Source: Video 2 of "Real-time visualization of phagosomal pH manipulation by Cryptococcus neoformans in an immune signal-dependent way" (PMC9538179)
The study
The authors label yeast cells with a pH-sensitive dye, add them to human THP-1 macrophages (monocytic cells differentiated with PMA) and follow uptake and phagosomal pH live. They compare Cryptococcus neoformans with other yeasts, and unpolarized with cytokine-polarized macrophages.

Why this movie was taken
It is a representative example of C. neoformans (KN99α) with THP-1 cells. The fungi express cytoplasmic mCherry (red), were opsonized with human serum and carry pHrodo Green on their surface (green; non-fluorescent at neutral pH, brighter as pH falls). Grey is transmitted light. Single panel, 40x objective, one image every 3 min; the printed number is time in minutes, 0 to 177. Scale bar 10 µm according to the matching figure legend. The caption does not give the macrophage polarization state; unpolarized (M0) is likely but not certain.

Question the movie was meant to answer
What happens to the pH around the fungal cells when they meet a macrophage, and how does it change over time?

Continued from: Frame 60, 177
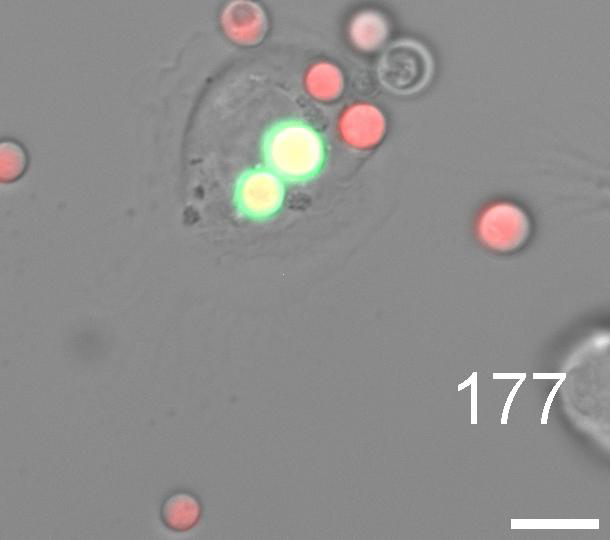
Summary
Cryptococcal yeasts reach the macrophages largely by drifting. Macrophages probably tether them through receptors for serum opsonins, then use actin-driven membrane to enclose them. V-ATPase, supplied by fusing endosomes and lysosomes, would then acidify the sealed phagosome; the movie labels none of this machinery.

One THP-1 macrophage caught a smaller yeast at its edge by about 39 min. A larger yeast, first carried by a second macrophage, came to rest against the same cell by about 54–57, probably by handover. The first cell's outline surrounded the smaller yeast by 57 and the larger by 72–75. pHrodo became clear around them at 69 and 84 (a trace on the larger at 81), about 9–12 min after apparent enclosure. Around the smaller yeast the signal rose steeply to about 81, then crept up until about 114; around the larger it levelled off by about 108–114. Both stayed high to 177, with a small late step on the smaller one that may be focus. The macrophage contracted, spread and ruffled without visibly expelling either yeast.

From 120 and 135 it also held a third and a fourth yeast, probably tethered at its margin. Neither was clearly engulfed or acidified by the end. Free yeasts never showed pHrodo signal.

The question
The movie answers partly: clearly for direction and timing, not for actual pH. The fluid around the yeasts gives no pHrodo signal before uptake (frame 0), and contact alone does not change this. Enclosure is followed within about 12 min by acidification, one phagosome at a time: at 75 the smaller yeast has a pHrodo rim while its enclosed neighbour is still dark. Both are bright at 114, and they remain so at 135 and 177 while yeasts at the margin stay dark. The long plateau is informative, because the dye can report reversal: in companion movies of the study, other cryptococcal phagosomes fade over about an hour, or lose signal within minutes when yeasts are expelled.

No calibration was shown, the signal is clipped in places, and one focal plane cannot prove sealing. In other work capsule buffering and urease raise cryptococcal phagosome pH (PMC6200979, PMC6021110), which a bright, saturated signal here cannot exclude. This is one macrophage and two phagosomes, so it cannot compare yeast species or polarization states.

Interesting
First, the third and fourth yeasts stayed at the macrophage without acidifying for 57 and 42 min, whereas the first took about 30 from contact. Two earlier meals may limit membrane or receptors, or these yeasts may be less opsonized or have thicker capsules. Absence of pHrodo alone does not prove they are outside: in a companion movie a yeast that a macrophage appears to wrap never gains signal. The delay is fairly certain, its cause unknown. Staining external yeasts with an impermeant anti-capsule antibody, and comparing uptake by empty and loaded macrophages, would test this.

Second, neighbouring phagosomes acidified 15 min apart with similar lags after enclosure. Each may run its own maturation clock rather than follow a cell-wide switch. Confidence is moderate, with only two events. Tagged V-ATPase and LAMP1, with a membrane marker to time sealing, would test it in many cells.

Third, the larger yeast seems to pass between macrophages before it acidifies. Since it never showed pHrodo on its first carrier, surface-bound prey was probably handed over, rather than expelled from one acid phagosome and taken up by another, as in the cell-to-cell transfer reported for this fungus (PMC9302974). Confidence is low to moderate, because the cells overlapped out of focus at 33–51. Z-stacks with differently labelled macrophages would settle it.

